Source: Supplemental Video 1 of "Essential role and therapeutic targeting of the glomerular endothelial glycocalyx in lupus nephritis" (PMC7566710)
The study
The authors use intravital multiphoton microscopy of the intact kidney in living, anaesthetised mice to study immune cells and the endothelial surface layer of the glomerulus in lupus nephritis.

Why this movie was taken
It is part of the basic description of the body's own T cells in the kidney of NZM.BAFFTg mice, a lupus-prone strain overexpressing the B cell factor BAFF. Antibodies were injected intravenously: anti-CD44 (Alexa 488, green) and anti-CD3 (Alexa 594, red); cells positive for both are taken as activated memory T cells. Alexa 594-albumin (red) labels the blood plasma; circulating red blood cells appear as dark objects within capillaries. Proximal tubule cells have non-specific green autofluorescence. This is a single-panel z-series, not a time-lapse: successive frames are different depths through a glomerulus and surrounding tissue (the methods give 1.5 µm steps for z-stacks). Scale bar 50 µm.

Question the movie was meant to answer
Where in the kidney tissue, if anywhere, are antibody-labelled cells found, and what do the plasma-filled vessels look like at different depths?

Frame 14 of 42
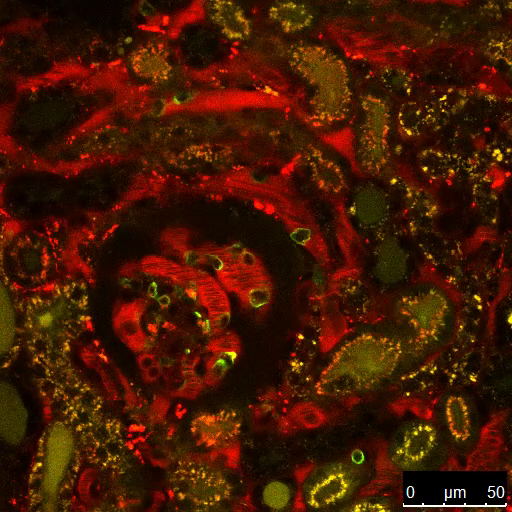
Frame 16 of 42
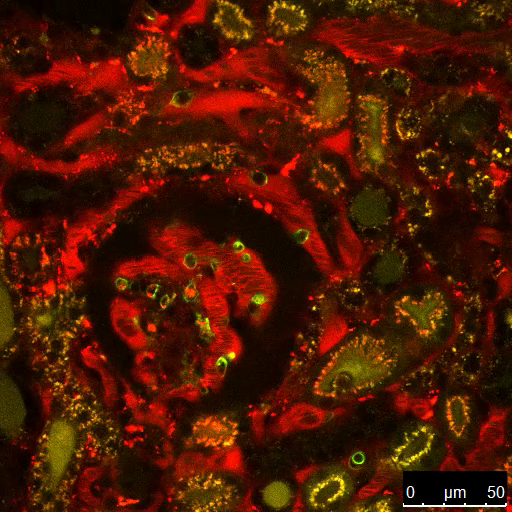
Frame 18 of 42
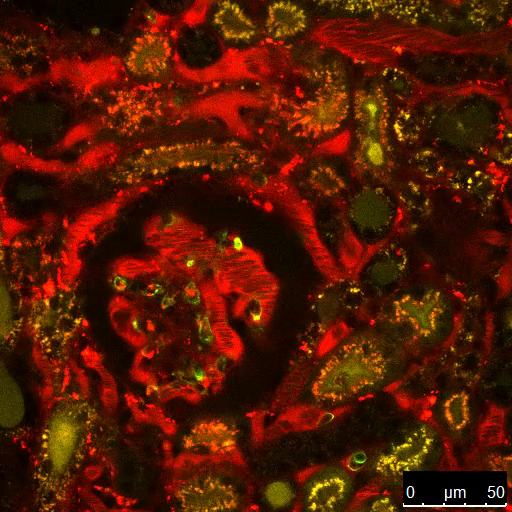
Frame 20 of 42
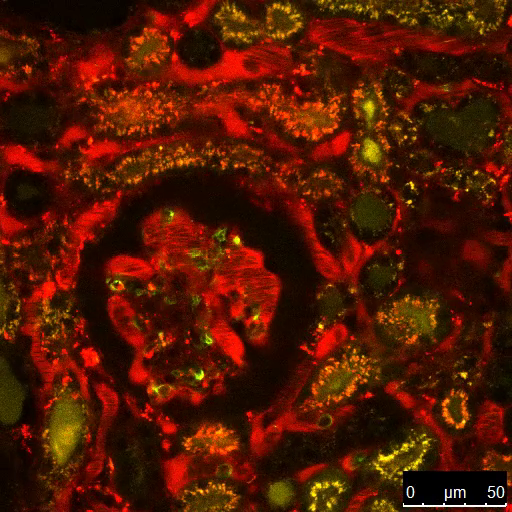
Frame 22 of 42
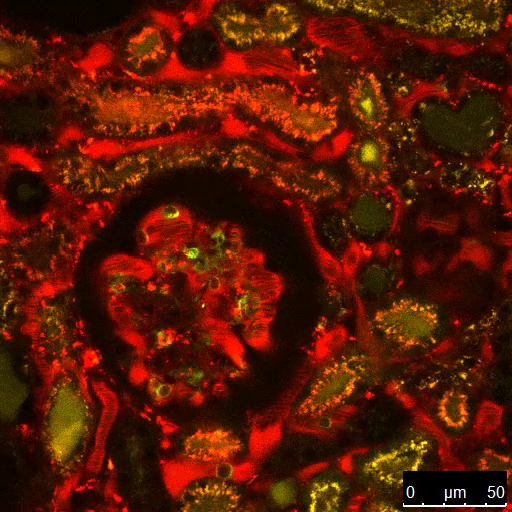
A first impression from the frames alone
A core without visible flow encircled by ballooned, flowing capillary loops. Seen: from about frame 14, and most clearly in frames 28-34, wide plasma-filled loops with red-cell streaks form a ring around a granular core with no streaked channel. Several loops look about 18-28 µm wide against the scale bar. Bright loops sit on all sides in the same planes, so simple loss of signal with depth does not explain the core well. Inference: mesangial expansion, sclerosis or thrombosis may have closed the central capillaries and diverted blood outward. Alternatively, mesangiolysis may have released the mesangial anchors and let the loops balloon like microaneurysms. The second explanation would make the widening a structural failure and not just diverted flow.

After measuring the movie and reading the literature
Flowless glomerular core ringed by swollen capillaries
In one kidney filtering unit of a mouse with lupus nephritis, a dim centre shows little sign of moving blood while wide, blood-filled capillaries surround it; a neighbouring unit has a similar dim centre.

A healthy glomerulus is a ball of capillaries, and blood flows through its middle. In this mouse with lupus nephritis, one large glomerulus looks different. In about frames 28-36 its centre is a dim, granular mass surrounded by blood-filled loops. No direct flow recording, tissue marker or healthy z-stack is available, so the cause remains open.

The core has about 40% of the loops' plasma signal, with a sharp step between them. Moving red cells leave horizontal dark streaks. These were stronger in loops than in the core in 7 of 9 planes, and loop patches dimmed to core brightness kept theirs. Dimness alone therefore does not hide the streaks. Two planes, frames 18 and 28, showed no difference, and some core patches scored high in every plane, so complete absence of flow is not proved.

The loops are wide, but less than first claimed. Of 13 usable profiles, 11 measured 13-21 um; 3 further profiles failed. The 28 um figure is unsupported. This paper offers no measured baseline; the follow-up study by the same approach gives about 7 um in healthy mice and over 20 um in Alport mice.

The stated depth range was too broad. Before frame 28 the dark region is segmental and crossed by flowing loops, and late in the stack bright material returns to the centre. The neighbouring glomerulus has a dim core at frames 32-40 by eye, although my radial profiles did not capture it, and its rim loops look narrower. Videos 4 and 6 lack the pattern, but may not reach the same depth.

The authors' legend already says there is no blood flow in a focal segmental area. Closure or replacement of central capillaries by cells and matrix, with stretched remaining loops, is the likeliest inference; obstructed capillaries are reported in lupus biopsies. Mesangial breakdown can cause ballooning, but lost anchors are not seen here. A normal mesangial stalk or thrombosis cannot be excluded.

I found no description of the widening in the source passages searched. The Discussion cites this video in support of lack of clogging, which sits uneasily with its legend. Distended capillaries with blocked flow were later published in Alport mice. What is left is a new instance in one living lupus glomerulus, already partly reported. Line scans in core and rim, then endothelial and mesangial staining of the same glomerulus, would test it.

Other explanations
1. Mesangiolysis with microaneurysm-like ballooning (~12%). FOR: smooth bulging wide loops; a recognised route to capillary microaneurysms, also in membranoproliferative-pattern nephritis. AGAINST: core stays a granular mass, no merging of lumina shown; neighbour has a core without marked ballooning (by eye). No mesangial marker, so untested.
2. Normal or modestly enlarged mesangial stalk, with central optical loss (~18%). FOR: central planes always hold more mesangium; signal falls with depth; no healthy z-stack at matched depth. AGAINST: bright loops surround the core in the same planes; healthy tufts in Fig. 3A,B are filled with narrow loops to the middle, though one plane each; flat radial profiles in Videos 4 and 6.
3. Thrombosis (~5%). FOR: microthrombi with distended capillaries reported in Alport mice. AGAINST: no platelet or fibrin label; bright granules could be trapped albumin or antibody-labelled material.
Saturation or repeated frames: excluded.

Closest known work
Nearest: PMC8765042 (opened), same approach and a follow-up to this work, in Alport mice: distended glomerular capillaries >20 um vs ~7 um in controls, aneurysms, microthrombi, cells blocking flow, sclerotic glomeruli; histology largely missed distension. What differs: disease, distension mainly at the afferent end, and in the passages read no dim core with a perfused ring. PMC8233400 (opened): biopsies with obstructed capillaries in lupus, and small loops relocated to the periphery in post-streptococcal nephritis; fixed tissue. PMC13301001 (opened): microaneurysms with mesangiolysis in membranoproliferative-pattern nephritis, 3 lupus cases in the series; fixed tissue. Source PMC7566710 (opened): no-flow segment in the legend. Left as new: the core-and-ring arrangement with wide loops in one living lupus glomerulus.

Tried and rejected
Whole-mask streak metric and hand-placed control boxes: the peritubular box gave negative values because vertical walls dominated; replaced by patch anisotropy with a dimmed-loop control. 3 of 16 line profiles, all across the right round loop or its neighbour's plane, failed and were discarded. Radial profiles of the second glomerulus did not show the core (inner bins equal to or above outer bins), as the ellipse was off-centre and cut by the frame edge; its core rests on eye only. Pure depth loss rejected as the full cause. Loop calibre in the other movies not measured: no scale bar seen.

